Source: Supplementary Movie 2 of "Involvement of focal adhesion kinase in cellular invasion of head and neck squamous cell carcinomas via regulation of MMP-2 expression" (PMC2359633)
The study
The authors disrupt FAK signalling in two human carcinoma cell lines, SCC40 and SCC38, and examine cell behaviour. They use either stable expression of FRNK, a kinase-lacking C-terminal part of FAK used as a dominant negative (control: empty pWZL vector), or siRNA against FAK (control: non-targeting siRNA).

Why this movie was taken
It belongs to the random motility assay. Cells were plated sparsely, with serum, on fibronectin, collagen or Matrigel and filmed by time-lapse with a x20 objective. The methods give one image every 15 min for 12 h, but the frame count does not match this exactly, so the timing of this file is unsure. Single panel, greyscale transmitted light, no fluorescent marker, no printed clock or scale bar. The caption does not give the cell line, substrate or treatment; there are four movies, and this one may show FRNK-expressing cells, but it could be a control or siRNA condition.

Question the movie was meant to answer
How do individual cells move and change shape over time in this condition?

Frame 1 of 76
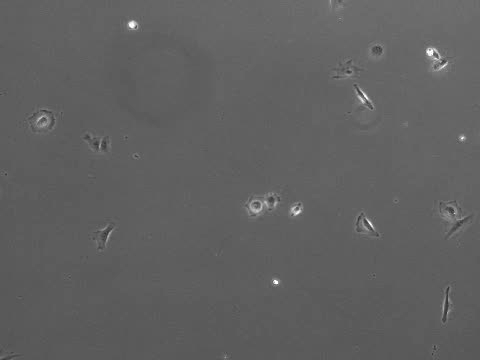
These head and neck carcinoma cells are crawling epithelial cells plated far enough apart that each must generate its own polarity. Such a cell normally pushes out an actin-driven lamellipodium, grips the matrix through integrin adhesions, pulls its body forward with actomyosin and releases its rear. FAK is recruited to those adhesions, where with Src it promotes adhesion turnover and tunes Rac and Rho activity. FRNK keeps the adhesion-targeting region but lacks the kinase, so it competes with FAK at these sites. The experiment asks whether weakening FAK changes how cells spread, polarise and travel, though which condition this file shows is unknown.

The population is already attached but varied in shape. Several cells are well spread, with a thin, ragged margin around a thicker nuclear region. Others are narrow spindles, and one is a wedge with a broad sheet to one side of its thick body, possibly a leading edge. A few small, phase-bright round cells are weakly attached, dividing or dying; one frame cannot say which. Some cells touch in pairs, either as recent daughters or through chance contact. Shape suggests polarity in some cells, but direction and speed can only come from later frames.

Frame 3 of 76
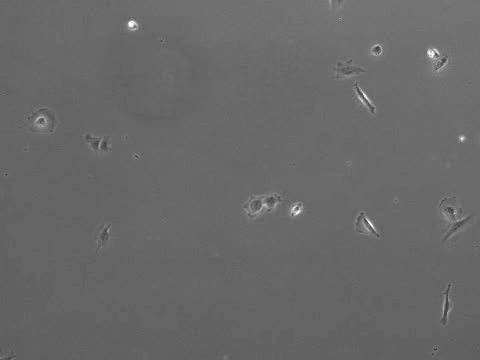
The cells are remodelling their edges faster than they are travelling: protrusion and retraction reshape them while most bodies stay put. The left member of the central pair has flattened, losing the bright halo around its thick centre as its ragged margin pushes outward, probably by actin-driven spreading on new integrin adhesions. The isolated cell at lower left does the opposite, pulling in its broad body to a narrower, spiky shape, as expected if adhesions release and actomyosin contracts. The upper spindle and the spindle beside the spread cell at right both lengthen at their lower ends, extending along their existing axes.

The wedge cell keeps its broad sheet but barely advances, so the sheet is not yet shown to be a working leading edge. One small bright round body has disappeared from below the central pair, so it was probably a loose, unattached cell that drifted off. All this change falls in a single step, too little to judge speed or the effect of FAK.

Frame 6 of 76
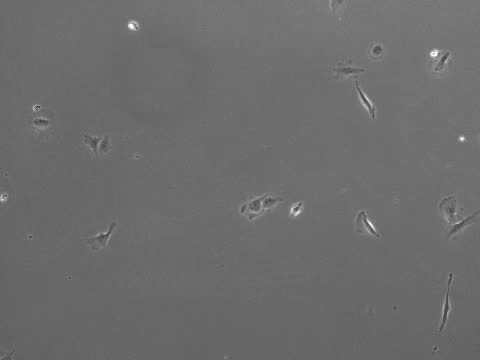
The cells are still reshaping more than travelling, but a few now show clearer polarity. The isolated lower-left cell reverses its earlier retraction, spreading a broad fan on one side and drawing the opposite side into a narrow process. That fits local Rac-driven actin assembly opposite a contractile end, though its body has hardly shifted, so the fan is not yet proven to lead. The lowest spindle lengthens at both ends, so its opposed protrusions stretch it without moving it. The spindle beside the spread cell does advance: its outer tip extends while its lower end withdraws, evidence that rear adhesions are releasing.

The rounded cell near the top right and the haloed cell at far left both lose their phase-bright rims, so they are probably flattening as adhesion strengthens. The granular body now beside the latter probably drifted in, since similar loose bodies come and go. The wedge cell stays anchored, making its sheet look less like a productive leading edge.

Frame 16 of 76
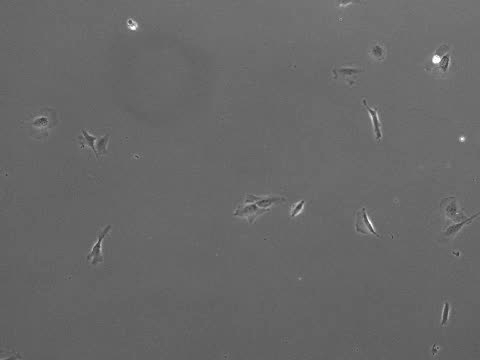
Two spindles now show how adhesion release turns stretching into movement, or fails to. The upper spindle detaches its rear abruptly beside the horizontal cell, shortens, then re-extends at both ends. Its body ends up farther from that neighbour, so this is real displacement, probably driven by actomyosin recoil once the rear adhesions let go. A new process points back the way it came, though, so its polarity is not firmly held. The lowest spindle instead tears. Both ends hold as bulbs while the shafts behind them thin to strands; first the upper and then the lower bulb is left as a separate fragment, and each moves a little farther outward. The cell collapses to about a third of its stretched length with little net travel, so both tips probably held on more firmly than their shafts could bear.

The lower-left cell swings its fan from its flank to its lower end, so that fan was not a stable leading edge. The far-left cell spreads a lamella nearly all around itself, gaining area without direction. The wedge cell stays put, and the thick body of the spindle beside the spread cell slips back, undoing its earlier advance. Without a control, none of this can be attributed to altered FAK.

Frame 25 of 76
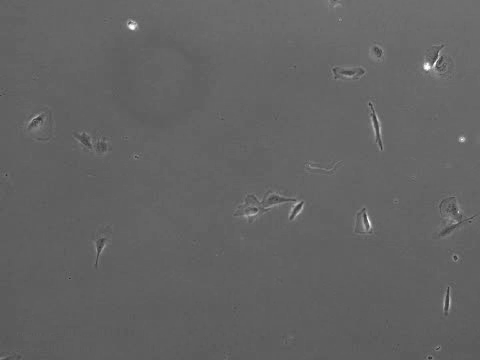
Polarity keeps being rebuilt here, but only some rebuilding becomes travel. The lower-left cell reverses front and rear: it draws its lower fan into a narrow tail and opens a new fan at the upper end. Its nucleus barely moves, so the switch probably redirects actin assembly and contractility without sustained pulling on the matrix. The far-left cell breaks its near-radial symmetry, gathering its lamella into a broad crescent on one side, still without clear travel.

The lowest spindle now translocates by roughly half its length, extending its upper end while withdrawing the lower, so front adhesion and rear release are coupled after its collapse. The right member of the central pair shifts away from its partner and reaches the small neighbouring spindle. The upper spindle withdraws its backward process, then stretches at both ends.

The wedge cell loses its lower tail late and abruptly, consistent with adhesion failure under tension, yet its body stays nearly in place.

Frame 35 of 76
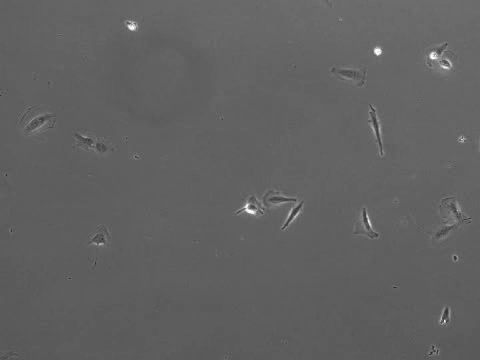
Three cells now abandon their spread shape and round up within the last few frames, while the rest of the population stays attached. The small cell near the top right, which had flattened, becomes a compact phase-bright sphere, so its spreading did not last. The spread cell near the top-right bright body shrinks and brightens too. The left member of the central pair thickens and draws in its margin, leaving thin processes that probably mark surviving adhesions, and separates from its partner. Mitotic rounding, contractile collapse or early death could each explain this; daughters or blebbing would decide.

Directional persistence stays weak. The lowest spindle's upper end releases abruptly and the cell shortens toward its lower end, undoing its earlier advance. The upper spindle withdraws its upper end, then regrows it, with little net travel. The spindle beside the spread cell draws its long outer process part of the way in, leaving a forked tip that still holds. By contrast, the small spindle beside the central pair steadily lengthens away from it, and the lower-left cell keeps its upper fan while its tail thins to a strand, its body edging toward the fan.

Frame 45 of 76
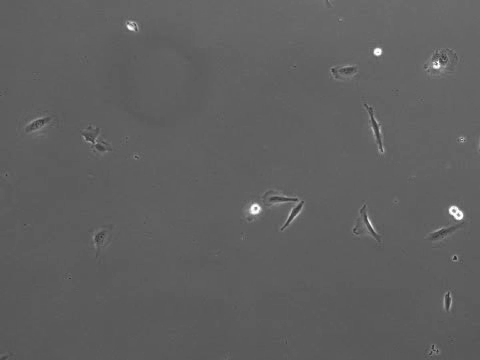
Two cells have divided, so one of the three earlier roundings was mitosis and a fourth cell has since followed. The left member of the central pair completes its rounding into a smooth sphere, then cleaves; one daughter remains phase-bright while a fainter patch beside it is probably the other starting to respread. The spread cell at right retracts from a broad sheet to a sphere within a single imaging interval, and later cleaves too, its daughters still round and touching. Each cell goes from first full sphere to visible cleavage in three intervals, about 45 min if images were taken every 15 min, so the two divisions keep similar time. In other adherent cells, mitotic entry degrades the integrin activator kindlin and dismantles focal adhesions, which lets the margin retract (PMC9106588).

The cell at far top right respreads without dividing, whereas the small sphere nearby stays round, already for twice as long as either dividing cell, without cleaving, so arrest, detachment or death is likelier there.

Migration remains weak: the lowest spindle shifts upward by about two thirds of its length, but the upper spindle and the wedge cell mainly reshape. The far-left cell keeps its lamella on both flanks, although its thin margin is barely visible in the last image. The horizontal cell extends and then withdraws a side process.

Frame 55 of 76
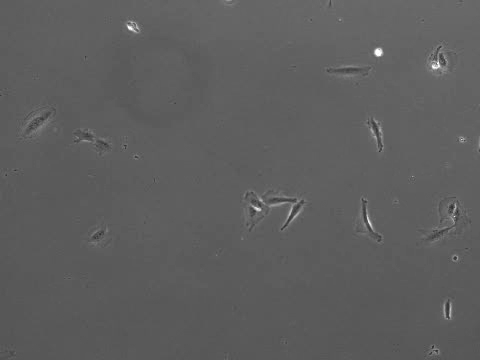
The cells leaving mitosis are rebuilding their matrix adhesions. The right-hand daughters go from touching spheres to flat cells in two imaging intervals, about 30 min at one image every 15 min, then spread broad, thin lamellae, and one meets the neighbouring spindle. The central daughters flatten just as fast and stay side by side, touching the horizontal neighbour; a small phase-bright body remains where the two meet, perhaps a rounded remnant or a thick overlapping edge. As mitotic cortical tension falls, integrin adhesions and Rac-driven actin probably reassemble, so adhesion formation still works in this condition, whatever its FAK status. The small sphere near the top right has now stayed round for about four times as long as the dividing cells did, making ordinary mitosis unlikely.

Elsewhere, shape changes still outpace travel. The upper spindle holds its stretch, then abruptly loses its upper end between the last frames while its lower end stays anchored, as expected if one end's adhesions fail under tension. The lower-left cell withdraws its tail, briefly extends up and to the side, then becomes compact. The far-left cell keeps a lamella on both flanks and stays in place. The lowest spindle edges farther up, then slips down by about half its length.

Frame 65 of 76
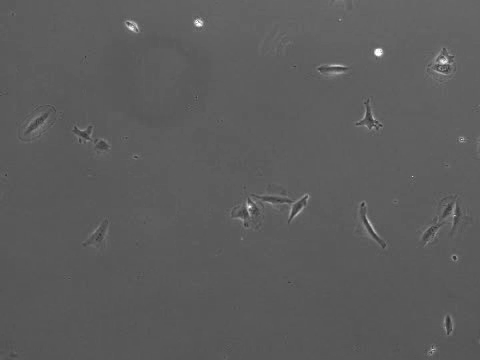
Protrusion sites, as well as protrusion lengths, are now being reset. The upper spindle regrows its lost upper end, withdraws its lower tip, then sprouts side processes near that end until it is three-pronged. Its body shifts toward the horizontal cell, so there is some travel, but several protrusions now probably compete, with no single Rac-active front dominating. The horizontal cell stretches, then abruptly releases one end and becomes shorter and thicker, its body shifting toward the end that held, as expected if contractility overcomes adhesion there.

The wedge cell retracts its upper end while its sheet fans out, then re-extends as a narrow spindle with much of the sheet gone. That supports the earlier doubt that this sheet was a productive front. The lower-left cell repolarises from compact to a tapered triangle, while the far-left cell keeps a smooth lamella on both flanks and stays put. The lowest spindle moves down by over half its length, continuing its earlier reversal. The right-hand daughters narrow from broad sheets into tapered cells, so post-mitotic spreading gives way to elongation.

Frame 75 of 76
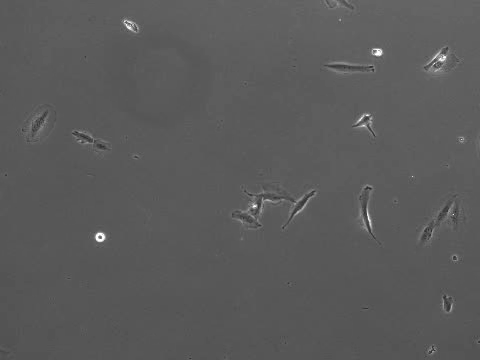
The lower-left cell has abruptly lost its spread shape, probably entering mitosis. It is still tapered and attached until shortly after mid-interval, then a single imaging step later a bright oval occupies its place, and this becomes a stationary sphere. The right-hand cell rounded just as fast before dividing, but no cleavage is visible here, so contractile collapse or death remains possible. The small sphere near the top right, round for about six hours if images are 15 min apart, now lengthens and becomes two-lobed and uneven, which could be a very late division, blebbing or breakdown.

The upper horizontal cell lengthens at both ends to more than twice its length, then withdraws its outer end while the end nearest the small sphere holds its advance, so protrusion and rear release are coupled. This carries its body about half a contracted length, but only back to where it lay before its last recoil. The wedge cell extends its upper end, thins its lower end into a tail and shifts toward the extending end, a more convincing front-rear polarity than its earlier sheet. The lowest spindle reverses again, moving up by about one length. The upper spindle resolves its competing protrusions by abruptly losing its upper arm, becoming compact and brighter.

These cells can therefore move, but direction is rarely retained; without a control, FAK's role stays unresolved.

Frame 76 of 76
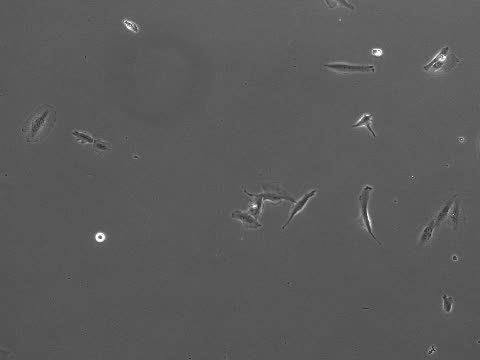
No cell changes shape or position in this last step, and even the finest processes and loose bodies match, because this is a repeat of the previous image and not a pause in motility. About two in five steps in the file are such repeats, leaving 47 distinct images. At the stated 15 min spacing they span about 11.5 h, close to the 12 h of the assay, so the published interval is probably right and the extra frames explain the mismatch.

The film therefore ends with several outcomes open. The lower-left cell is still an uncleaved sphere, so mitosis remains likely but unproven, and the small sphere near the top right is two-lobed without clear daughters. The upper spindle is still compact with its remaining processes attached, and the wedge cell keeps its broad upper end and thin tail, but neither shows whether that shape will become travel. Across the movie, the cells protrude, contract, divide and respread, yet most lose or reverse their polarity before moving far. Whether altered FAK signalling contributes needs tracks from a matched control.

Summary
These sparsely plated carcinoma cells move by coupling actin-driven protrusion and integrin adhesion to contraction and rear release. Here that cycle runs but seldom stays pointed one way. The file holds 47 distinct images, the other frames being repeats; at the stated 15 min spacing they span about 11.5 h.

In frames 1–16 the cells mainly spread and reshape; the upper spindle releases its rear and shifts, while the lowest spindle stretches, leaves both tips behind as fragments and collapses. By frame 25 the lower-left cell has swapped front and rear, and the lowest spindle translocates, only to reverse later. Around frames 33–45 the left central cell and the right-hand spread cell round up and divide, each about 45 min after becoming a sphere. Their daughters flatten within about 30 min, so adhesions can still be rebuilt. By frame 65 the upper spindle is three-pronged and the wedge cell has lost most of its broad sheet. By frame 75 the horizontal cell has regained the ground it lost in a recoil, the small sphere has become two-lobed and the lower-left cell has rounded, possibly for mitosis. Frame 76 is a repeated image.

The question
Partly answered. In this condition, individual cells change shape continually but travel little, with episodic displacement and frequent reversals. The lowest spindle swings up and down over a little more than one of its own lengths (frames 16, 25, 35, 48, 67, 75) and ends where it began. The upper spindle shifts by nearly its starting length by frame 25 and keeps most of that shift. The horizontal cell doubles in length and recoils, with almost no net travel between frames 55 and 75. The wedge cell moves modestly late on, and the far-left cell enlarges while staying nearly in place.

Absolute speed cannot be stated, because there is no scale. The three companion movies share the same timing, and in Movie 1 cells also divide, stretch and shed an end, but their treatments are not given either. The movie therefore cannot show whether FAK disruption causes this behaviour.

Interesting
1. The lowest spindle sheds both tips (frames 8–13), then reverses repeatedly along nearly the same axis. Fragmentation is known when rear retraction fails during migration (PMC7842913), and FRNK stabilised adhesions in cells under genotoxic stress (PMC10082854), so over-firm tips are a tempting guess. A cell in Movie 1 also sheds an end, so this may be ordinary for these cells. The shedding and reversals are clear; the cause is not. Paxillin imaging with Rac and RhoA biosensors, in FRNK and vector cells, could test it.

2. The far-left cell develops a smooth lamella on both flanks of an elongated central region and stays put (frames 35, 65, 76). Balanced protrusion could prevent symmetry breaking. I am confident of the shape, and one cell in Movie 1 keeps a similar form, but two cells are few. Traction microscopy and local Rac photoactivation could test it.

3. The small cell near the top right flattens, rounds by frame 35 and stays round for about six hours, roughly eight times as long as each dividing cell's sphere lasts, before becoming two-lobed in frames 73–76. Mitotic arrest with late division, blebbing or death are all possible; confidence in any one is low. Labelled histone with a caspase reporter, filmed for longer, would separate them.

